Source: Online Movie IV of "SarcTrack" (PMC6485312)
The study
The authors present software that tracks fluorescently tagged sarcomeres in beating cardiomyocytes made from human induced pluripotent stem cells, and use it to compare tags, ages, drugs and a gene variant.

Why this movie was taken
It belongs to the drug tests. Cells carry GFP on titin (TTN-GFP, green), which marks sarcomere Z-discs, and are at day 30 of differentiation. CK-1827452 is a small molecule described as a myosin activator. Printed labels give the dose: 0 µM in the first usable frame, 10 µM in the last; these frames show different fields of cells. Intermediate doses may appear, but this is not confirmed. Fluorescence microscopy, 100x objective. In the methods, plates were equilibrated for 1 h after each dose, and videos lasted 5 s at 30 frames per second or more. No clock or scale bar is visible in the two frames; pacing is not stated.

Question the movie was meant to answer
Does beating of the cells and their sarcomeres differ between doses of CK-1827452, and if so, how?

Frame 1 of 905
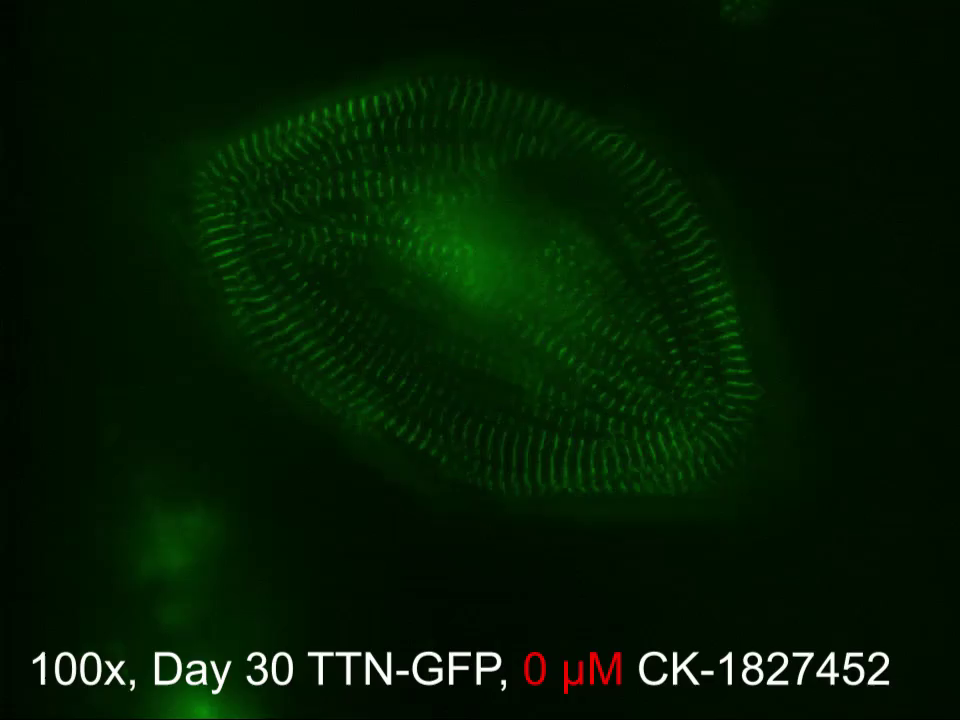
This heart muscle cell, made from human stem cells, has built a working contractile lattice, and with no drug present it provides the baseline. TTN-GFP marks the Z-discs, where titin and actin filaments are anchored, so each gap between neighbouring stripes is one sarcomere. The striped myofibrils run mostly along the cell margin and converge at its two tapered ends, where they probably pull on adhesions to the substrate. Deeper in the cell the striations are shorter, patchier and less aligned, typical of the immature architecture of such cells. The central haze is probably out-of-focus signal from the thicker region around the nucleus.

In each beat, calcium binds troponin and exposes actin, myosin heads pull the Z-discs together, and calcium removal lets them separate again, helped by titin's elastic recoil. CK-1827452 (omecamtiv mecarbil) is known to act on myosin itself, stabilising heads poised for the power stroke so that more engage actin and contraction lasts longer, without needing a larger calcium transient. The test is whether higher doses alter the extent of shortening, its duration or relaxation. The Z-discs here are distinct and regularly spaced, but one still cannot show whether the cell is resting or partway through a beat.

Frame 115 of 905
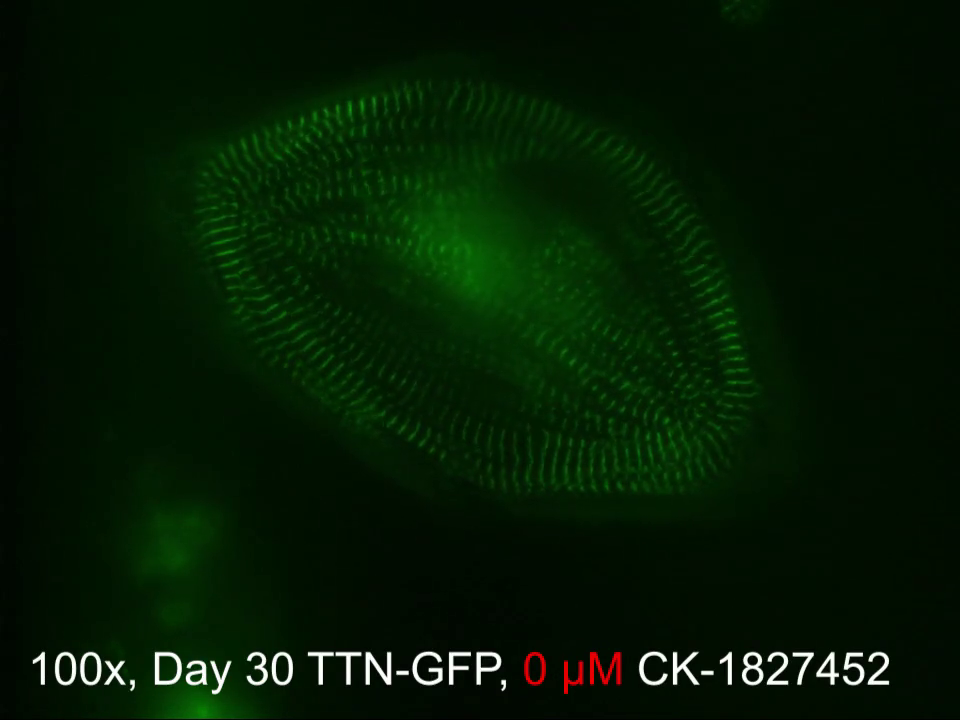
The untreated cell is beating rhythmically, and it shortens and re-extends without losing its sarcomere order. It completes two full contractions, peaking near frames 13 and 63, and is now relaxing from a third that peaked near frame 109. Each beat lasts about 15 frames at half-height and one starts about every 47 frames, roughly 1.6 s if this is the 5-second clip the methods describe.

In each beat the curved marginal myofibrils draw inward and their sarcomeres shorten by only about 1 to 3%. The tapered ends move in by less than a quarter of a sarcomere, while parts of the flank and interior move about twice as far. That geometry fits sarcomeres shortening in series along an arc held at both ends, so the tips probably adhere firmly and much of the force is borne there as tension.

Between beats the cell returns to the same extended arrangement and pauses, presumably as calcium is cleared, myosin heads detach, and titin and the stretched attachments recoil. The first frame matches this extended state, so it was at rest.

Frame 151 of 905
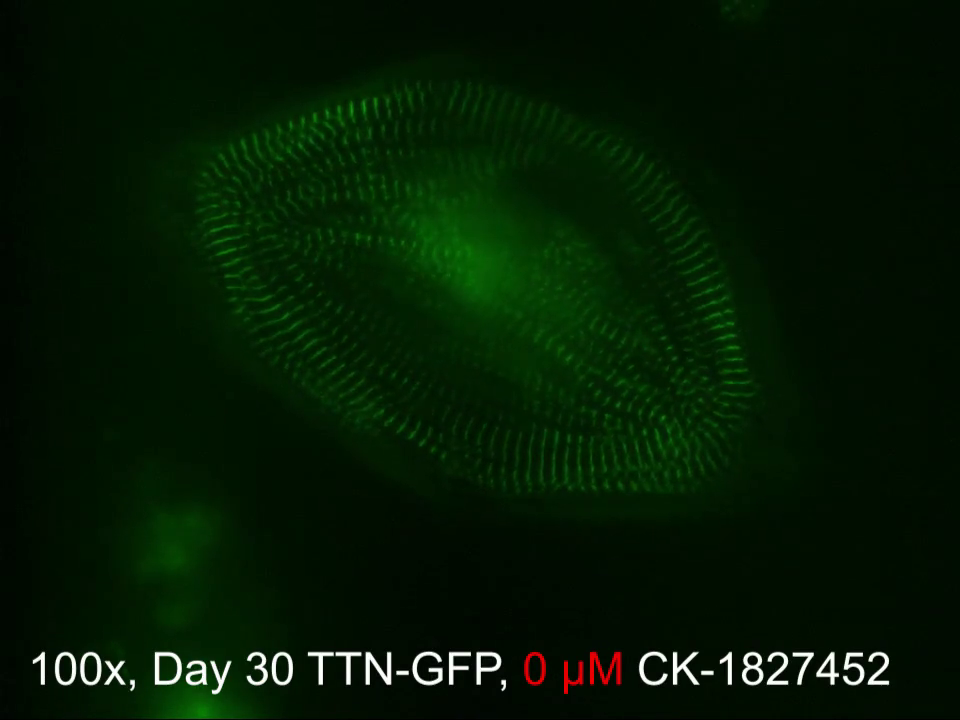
The untreated cell finishes relaxing, stays extended, and then begins its next contraction. The marginal myofibrils ease outward until about frame 121, hold still for some 25 frames, and from about frame 147 the flank draws inward, with the inner striations and perinuclear region shifting too.

During the pause, cytosolic calcium is probably low enough for troponin-tropomyosin to keep most myosin heads off actin. The renewed movement fits a fresh calcium release reaching the whole cell, because margin and interior move within the same short window, although a small inner shift could also be passive pulling by the stronger outer fibrils. The new beat arrives at the same interval as the earlier ones, so the rhythm is regular. The Z-discs stay distinct and the tapered ends move less than the flanks, so the lattice still shortens against firm attachments. This clear extended pause, about half of each cycle, is a useful baseline: a myosin activator that prolongs contraction would be expected to cut into it.

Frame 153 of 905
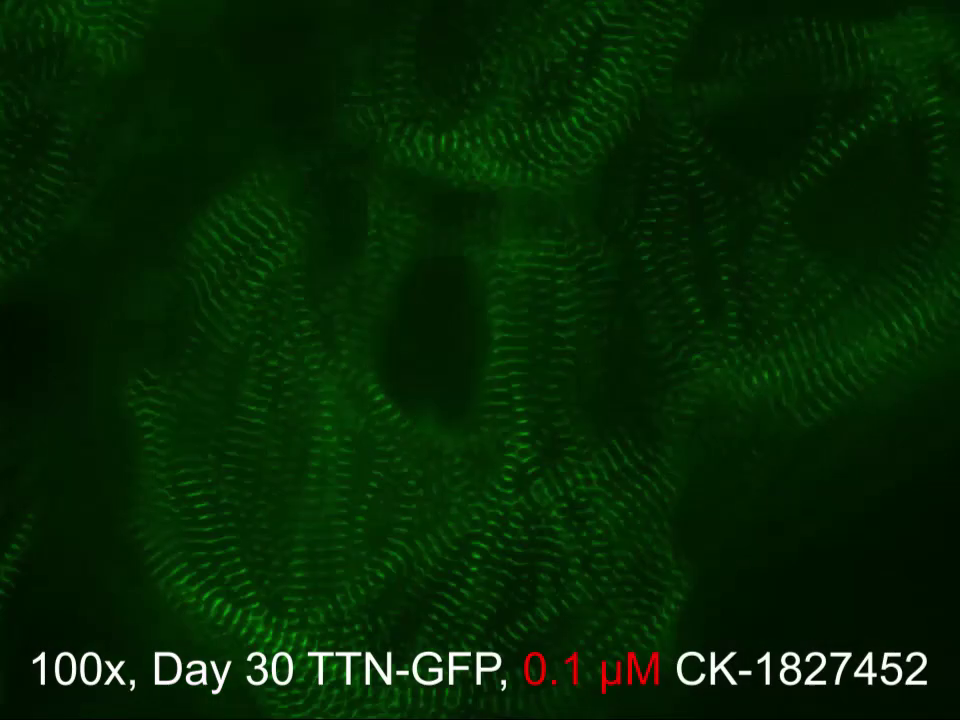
The movie now moves to different cells, treated with 0.1 µM CK-1827452, so the new architecture is not a response to the drug. Several heart muscle cells lie close together here, and they have built more crowded lattices than the baseline cell. TTN-GFP still marks crisp, regularly spaced Z-discs, so sarcomere order is intact at this dose. The myofibrils run in several directions, curving along cell margins and passing beside a titin-poor oval that is probably a nucleus, though a gap between cells is possible.

With so many axes, and neighbours probably pulling on one another, shortening along one bundle may stretch or tilt another. Spacing between Z-discs will therefore report contraction better than cell outline. In other work omecamtiv acts at roughly submicromolar to micromolar levels, so any effect here may be modest. The beat phase is still unknown, and differences from the first cell could simply reflect cell-to-cell variation.

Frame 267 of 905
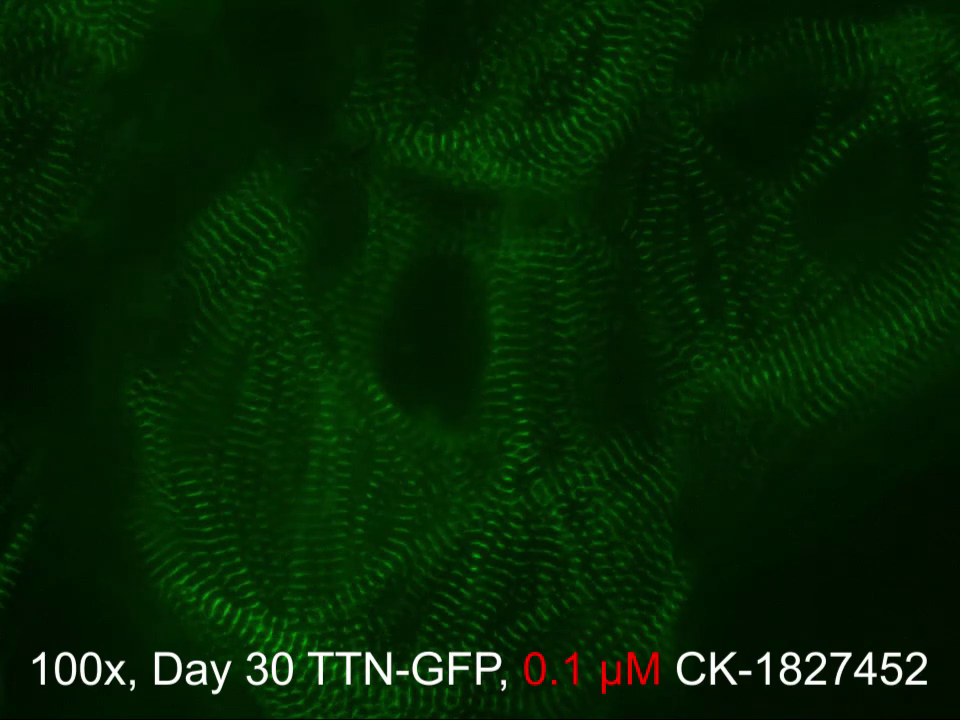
At 0.1 µM, this tightly packed group of heart muscle cells beats strongly: it contracts and fully relaxes twice, near frames 176 to 197 and 238 to 259, and is back at rest now. The cells start within a few frames of one another. The curved bundle of the upper cell and the margin of the large cell beside the titin-poor oval draw in by about half a sarcomere, the bundle next to the oval shortens by 3 to 4%, and the sarcomeres shorten by about 2% on average. That is no less movement than in the untreated cell, although the myofibrils here pull along several axes. Some stretches lengthen while their neighbours shorten, so part of each local movement is passive pulling.

Each contraction lasts about 16 frames at half-height, almost the same as without drug, and a long flat pause of about 40 frames follows. Calcium and myosin heads therefore still clear the thin filaments between beats, and there is no sign of sustained contracture. The small difference from baseline is within what cell-to-cell variation could give. The nearly simultaneous start suggests electrical coupling through gap junctions, although mechanical pulling could contribute. The Z-discs remain distinct in every cell.

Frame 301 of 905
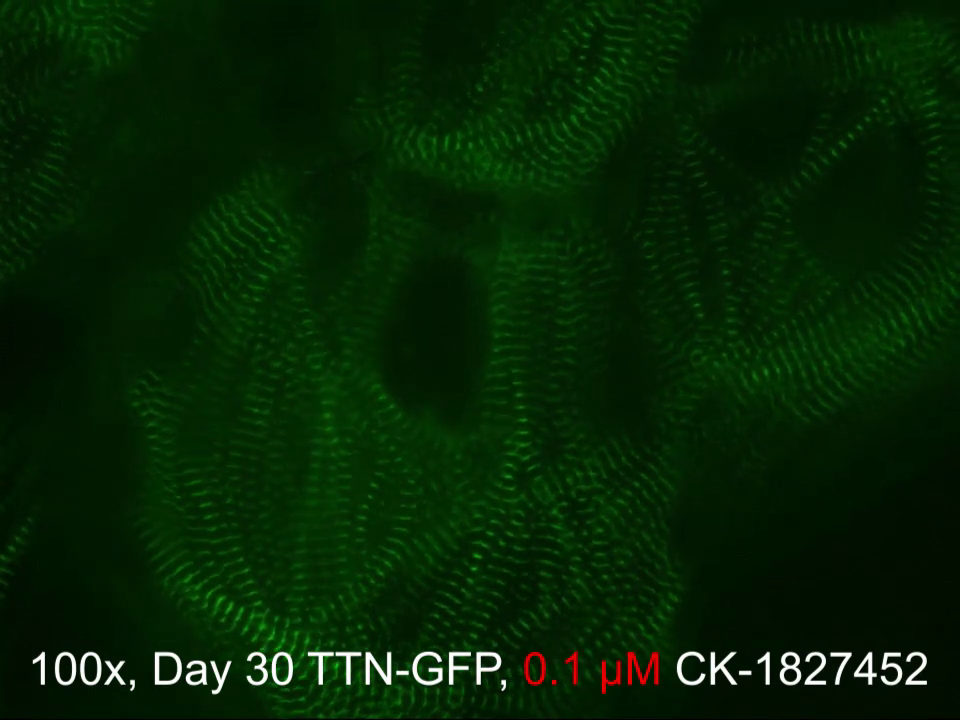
The 0.1 µM cells rest through most of this interval and then start a third beat near its end. The lattice holds nearly still until about frame 291. The curved bundle of the upper cell and the fan of thin fibrils then move first, the margin of the large cell draws inward over the next few frames, and the bundle beside the titin-poor oval follows last. By the end the margin has moved about half a sarcomere, close to its full excursion in the earlier beats.

The long quiet phase followed by abrupt movement fits calcium release switching on the thin filaments. Cells moving within a few frames of one another are probably electrically coupled through gap junctions, though the cell that moves first could also be pulling the next. The intervals between beats at this dose vary, from about 62 frames to 54, unlike the even rhythm of the untreated cell, which suggests spontaneous rather than imposed timing. As without drug, an extended pause persists, so this dose has not abolished relaxation.

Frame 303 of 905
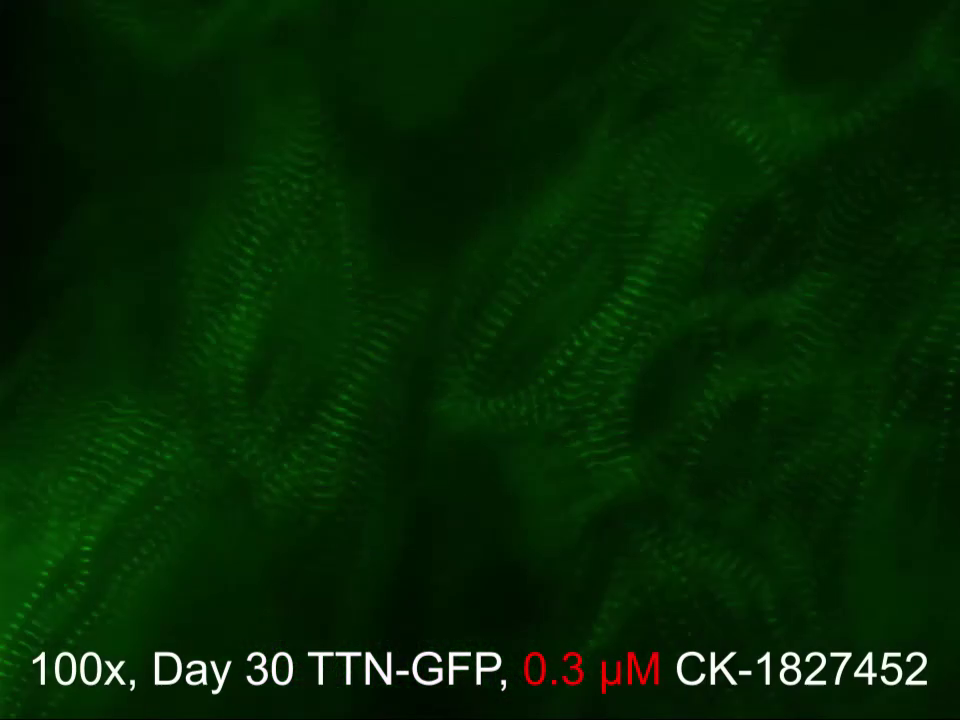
The movie moves on to another group of heart muscle cells, now at 0.3 µM CK-1827452, so neither the new layout nor the dimmer stripes can be read as a drug effect. These cells have built more elongated lattices: in the central cell, two bundles run side by side around a titin-poor core and meet at a narrow end, while the cell at lower left tapers from a broad striped sheet into thin fibrils seen as single rows of Z-discs. Because more of their sarcomeres share an axis, shortening here may oppose itself less than in the crowded 0.1 µM group.

TTN-GFP still resolves regular Z-discs, so sarcomere order survives this dose. The surrounding haze probably comes from thicker, out-of-focus parts of the cells. If the drug is acting, more myosin heads should engage per beat and hold longer, but the beat phase is not yet known.

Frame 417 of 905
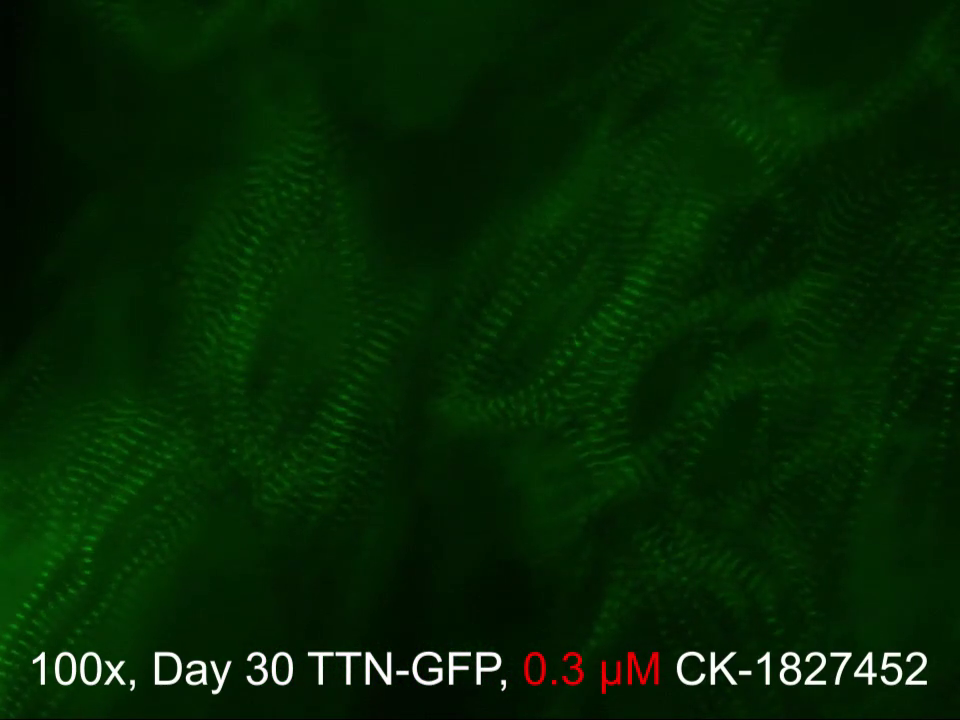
At 0.3 µM the heart muscle cells contract and relax fully twice, near frames 331 to 360 and 383 to 411, with larger excursions than in the untreated cell or the 0.1 µM group. Sarcomeres shorten by about 4% on average, and by up to 8% in one well-aligned bundle. In the lower-left cell, a thin fibril that buckles when the cell is at rest pulls straight in each beat and buckles again afterwards. This fits sarcomeres shortening in series between held ends, so the fibril must take up slack before it can bear tension.

Each contraction lasts about 22 frames at half-height, compared with about 15 without drug. The fibrils shorten quickly, creep on to a late peak, and then let go within a few frames. Longer engagement of myosin is what omecamtiv mecarbil is known to cause, but these are different cells, and their better-aligned fibrils could account for some of the larger movement.

Several cells change state within a few frames of one another, so they are probably electrically coupled, though passive pulling could contribute. The flat pauses and recovered buckle show that enough myosin heads detach between beats for the fibrils to re-extend, so this dose has not locked the cells in contraction. The cells are now again near their extended arrangement.

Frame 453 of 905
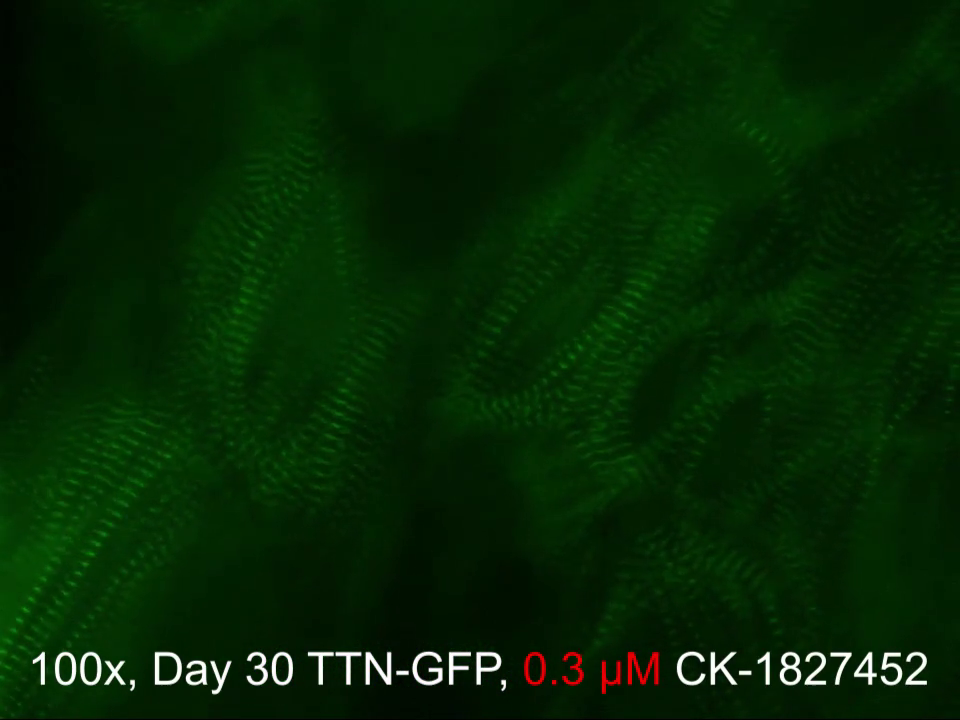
The 0.3 µM cells stay relaxed for nearly the whole interval, then contract together just before its end. In the lower-left cell, the thin fibril keeps its resting bend throughout the pause, then pulls almost straight in the final step, strengthening the earlier reading that serial shortening takes up slack between held ends. The Z-discs flanking the neighbouring cell's titin-poor core, and those in the cells to its right, shift in the same short window, as expected if one electrical wave triggers calcium release in all of them, although pulling between cells could add to it.

The abrupt start after a long quiet phase means the thin filaments still switch off between beats. Omecamtiv mecarbil is known to need calcium-activated thin filaments to produce force, so a preserved pause is compatible with an active drug. Its expected effect, slower or longer contraction, cannot be judged here because relaxation from this beat is not seen.

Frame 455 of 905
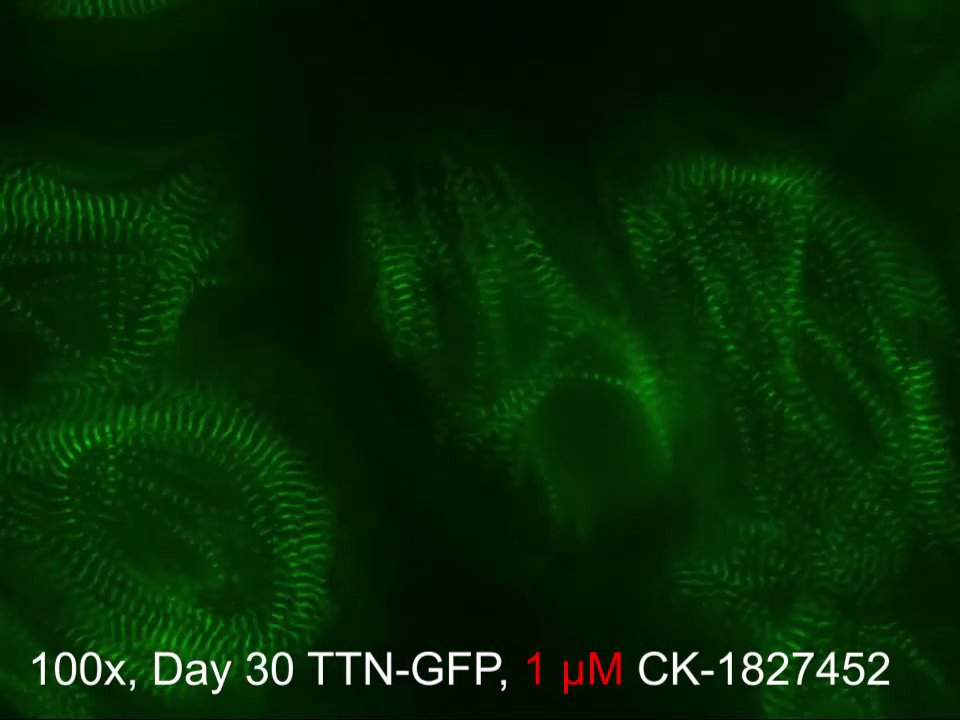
The movie switches to other heart muscle cells, now at 1 µM CK-1827452, so the new architecture and crisper stripes cannot be taken as drug effects. TTN-GFP shows well-ordered Z-discs, so sarcomere order is intact. The rounded cell at lower left has built a broad ring of myofibrils around its margin, with Z-discs pointing roughly outward; sarcomeres in such a hoop would be expected to cinch the cell inward as they shorten. Its neighbour above has two thick bundles meeting at a corner, with an inward-curving free edge on either side, as expected if the corner is a firm adhesion and the fibrils carry tension between anchors. The cells to the right divide their fibrils among several axes around titin-poor regions.

In other work, this dose lies in the range where omecamtiv mecarbil clearly prolongs contraction, and excess can slow relaxation. Whether these cells are resting or contracted is not yet known, so incomplete re-extension or a shorter pause is what to watch for.

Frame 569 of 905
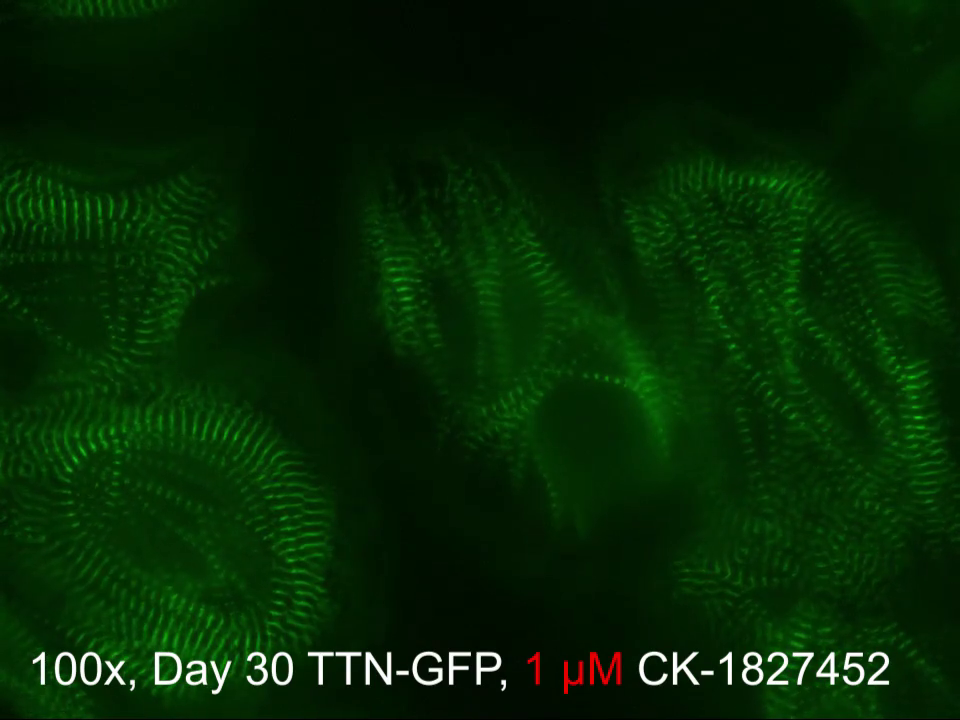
At 1 µM, these heart muscle cells beat fully and slowly. They were partly contracted at the start and finished relaxing by about frame 470. They then rested, contracted from about frame 489 with a peak near 505, relaxed fully by about 527, rested again, and began another contraction near 550. That beat peaked about two frames ago, so the cells are now strongly shortened.

The rounded cell's marginal hoop cinches inward by about 40% of a sarcomere and its arc shortens by about 2.5%, as expected when sarcomeres run around the rim. The central cell's curved edge and the outer bundles of the right-hand cell draw in too, and inner bundles of that cell shorten by about 4%. Across these cells, sarcomeres shorten by a little over 2% on average.

The contraction lasts about 24 to 26 frames at half-height, compared with 15 without drug, and both shortening and re-extension take longer. This fits myosin heads that stay attached longer, and slower contraction and relaxation at this dose have been reported in isolated cells (PMC8041714), although different cells are compared here. The pause is shortened, yet the cells still return to the same extended state, so there is no sign of growing residual tension between these beats. The lattice remains ordered throughout.

